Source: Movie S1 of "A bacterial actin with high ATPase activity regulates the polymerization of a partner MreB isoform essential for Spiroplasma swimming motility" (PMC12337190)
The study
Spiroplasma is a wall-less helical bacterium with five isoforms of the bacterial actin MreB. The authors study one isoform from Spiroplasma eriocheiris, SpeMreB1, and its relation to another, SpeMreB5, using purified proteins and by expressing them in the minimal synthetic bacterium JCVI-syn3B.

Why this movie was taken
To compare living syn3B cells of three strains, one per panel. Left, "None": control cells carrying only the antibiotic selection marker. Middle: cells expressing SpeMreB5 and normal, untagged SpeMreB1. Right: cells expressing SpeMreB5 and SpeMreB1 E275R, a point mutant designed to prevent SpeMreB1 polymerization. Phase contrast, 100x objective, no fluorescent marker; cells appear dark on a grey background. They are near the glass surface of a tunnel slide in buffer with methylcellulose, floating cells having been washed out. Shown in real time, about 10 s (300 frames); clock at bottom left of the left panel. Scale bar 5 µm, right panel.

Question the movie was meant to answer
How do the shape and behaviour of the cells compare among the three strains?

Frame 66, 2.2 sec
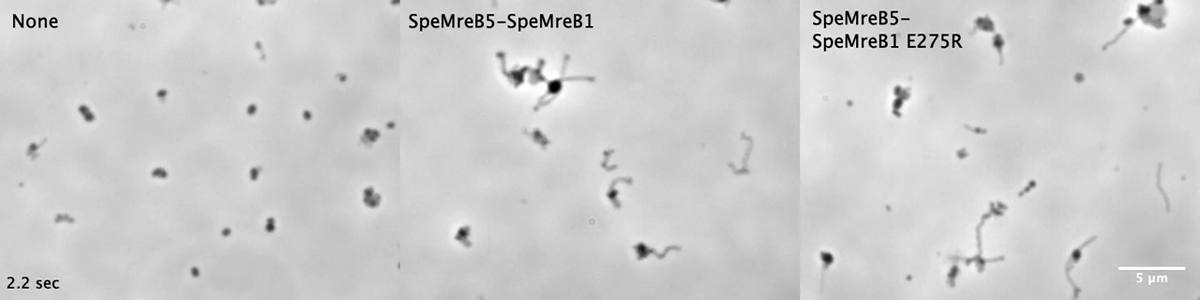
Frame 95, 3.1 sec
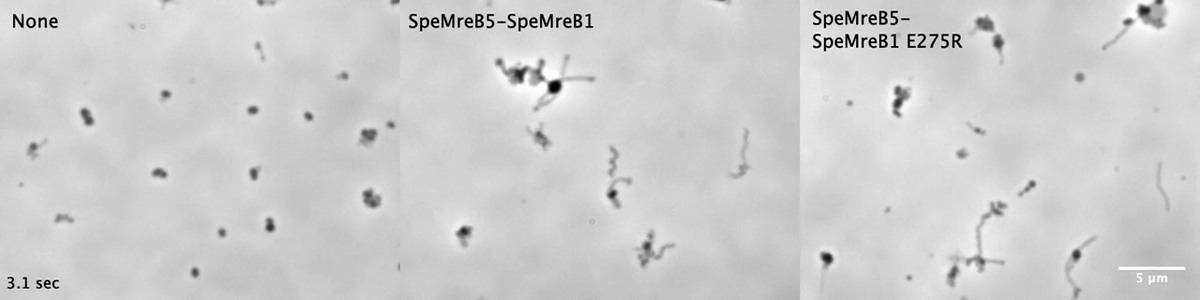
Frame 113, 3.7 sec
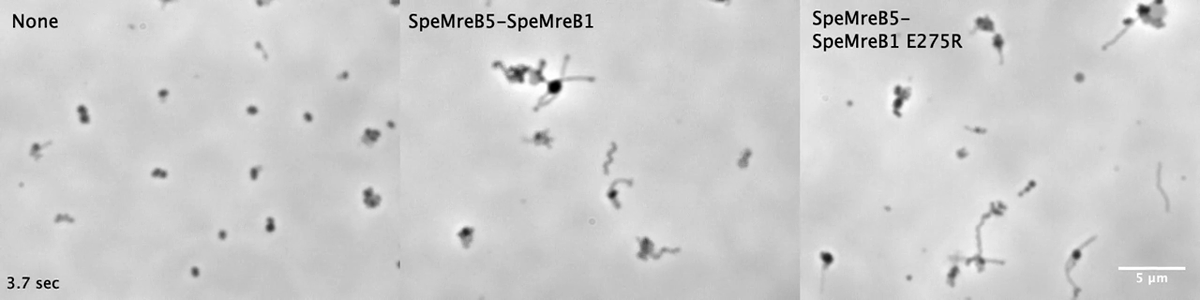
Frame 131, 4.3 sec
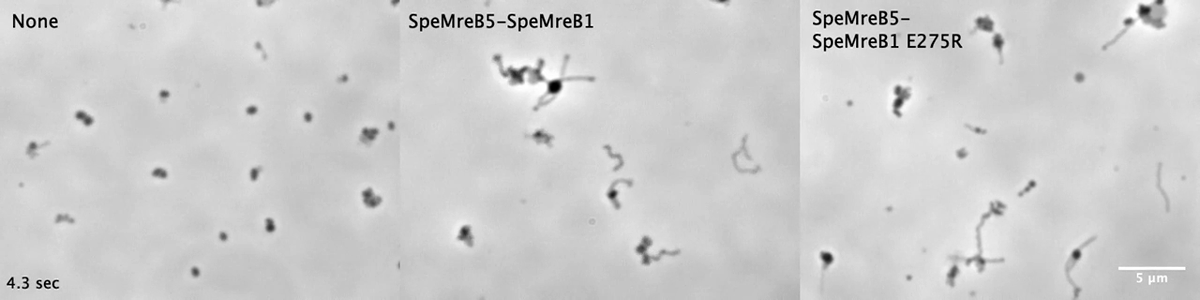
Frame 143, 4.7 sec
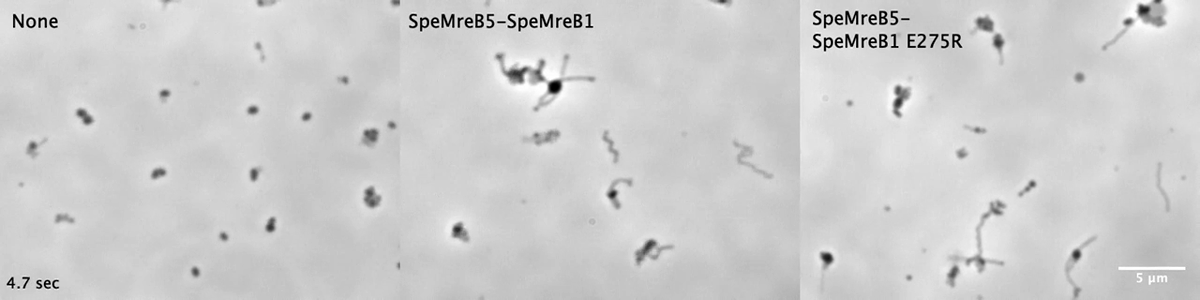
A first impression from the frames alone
The zigzag cell may reverse after its tip meets a neighbour, as if a blocked end cannot start the next switch. Seen: bends from about 1.0 s start at the end nearer the curved cell. By 3.1 s that tip lies against or almost against the curved cell, and the bend begun at 2.8 s probably turns back. The next bend appears within about 0.1-0.2 s at the opposite end, and the following run of switches carries the cell away. The movie also opens with the two cells touching, a bend in the free half and a retreat. Inference: load or contact at a tip may abort a switch and hand initiation to the other end, a mechanical reversal needing no dedicated sensor. Against it: only two contacts are seen, the first without its history, and the later reversal near 7.6 s happens away from this neighbour, although the far end was then tilted and could have met something out of focus.

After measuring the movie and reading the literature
Helical cell's reversal is not triggered by contact
In one swimming synthetic cell, three of about twelve bends turned back or faded, and none did so after touching another cell: in the one case near a neighbour, the tip came close only after the bend had gone.

What cannot be tested comes first: this is one cell for ten seconds, in two dimensions, with two contacts or near-contacts and about twelve bends, so no rates with and without contact can be compared.

Spiroplasma swims by sending a boundary between left- and right-handed helix, a kink, along its body. The first reader proposed that a tip meeting a neighbour aborts its kink and hands the next start to the other end.

The kink behaviour is largely as described. The bend-angle kymograph shows a bend starting at the lower end in frame 85, reaching mid-cell in 89-91, returning in 92 and gone in 93. Three or four frames later a bend starts at the upper end. Four other analysis settings give the same.

The contact comes too late. The darkness of the bridge between the cells registers the visible overlap at the movie's start (26.5 grey levels), yet is plain background in all nine frames 85-93. It rises only in 94-95. The lateral gap is 0.51-0.75 µm in frames 85-92, 0.39 in 93 and smallest, 0.34 µm, in 95, still not proof of touching. The neighbour does not move. Probably the cell, straightening as the bend leaves its lower end, pokes its tip toward the neighbour (inference).

Three of about twelve bends turn back or fade where they began; in-plane contact preceded none. The others are at frames 290-299, with nothing within 0.98 µm of the lower tip, and 120-123, with nothing within 1.98 µm of the upper. Of three changes of initiating end, one follows the near-contact closely, and another happens with at least 2 µm clearance.

One measurement goes against a simple reading. In frames 88-91 and 290-293 the lower end is unusually dark and the traced length short, so it was probably tilted or folded. The glass or an out-of-focus object could have loaded it. Seen: the visible neighbour was not touched in the image plane before the turn-back. Untested: what made bends turn back. Spontaneous, poorly coordinated switching is my preferred cause.

Movie S2 and Fig. S5 show no swimmer with which to test it. The source passages, Fig. 4 and Fig. S5 report only shape and motility. The nearest paper opened, PMC9710875, already describes reversals and little continuity of switching in syn3B carrying Spiroplasma genes; backward kinks, reversals and irregular initiation are known elsewhere. At most, the individual mid-cell turn-back is left as an undescribed detail. I found no report of contact-driven reversal in Spiroplasma, and this movie gives little reason to propose one.

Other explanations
1) The visible neighbour aborts the bend (first reader), about 2%. Against: order reversed; 0 of 3.
2) The near-contact at 94-95 influenced only where the next bend began, about 5%. For: right order, next bend 1-2 frames later. Against: 1 of 3 end changes; another occurs at 2 µm clearance; the opening contact shows no initiation.
3) Unseen load (glass, methylcellulose, hydrodynamic coupling at 0.5-0.7 µm), about 12%. For: cells lie near the glass (Methods); dark, shortened lower end at 88-91 and 290-293; attachment at poles stops kinks fully reaching the pole in related cells. Against: nothing visible; the fade at 120-123 has normal length and darkness.
4) Projection of a kink pair or axial rotation mimicking a return, about 6%. It would weaken the turn-back itself, not rescue the contact claim.

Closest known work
Nearest: PMC9710875 (opened). syn3B with Spiroplasma genes: glass-bound cells rotate with some reversals; switching has little continuity; the 5-1 pair moves and sometimes swims. Same: erratic switching in this chassis. Differs: the kymograph is from the seven-gene strain; no contact analysis. Its figures were read as captions only.
PMC5289999 (opened): S. eriocheiris swims mostly tip-first but reverses often. Differs: native cells, chemical cue.
PMC6244147 (opened): a few kink events push a free cell backwards.
PMC9663586 (opened): Mycoplasma expressing MreBs and fibril initiates kinks irregularly, without directional motility.
PMC13310577 (opened): pole-attached cells, kinks do not fully reach the pole.
PMC7099143: not readable.
Left as new: at most the individual mid-cell turn-back of a bend in a two-MreB cell, which I did not find described in the passages read; no new principle. Two searches on contact or obstacle reversal gave no Spiroplasma case.

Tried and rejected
Gap at three thresholds: 20 and 30 agree on the frame 94-95 minimum; 40 breaks up the faint cell and was not relied on. Neighbour deflection: none. Kymograph under four other settings: the three turn-backs and two full passages (32-41, 264-275) persist. Tilt check by length and darkness: came out against a simple in-plane reading. First crop missed the cell. Long right-hand cell folds on itself, bends not assignable. Movie S2 has no swimmer. Rate comparison with and without contact: too few events.

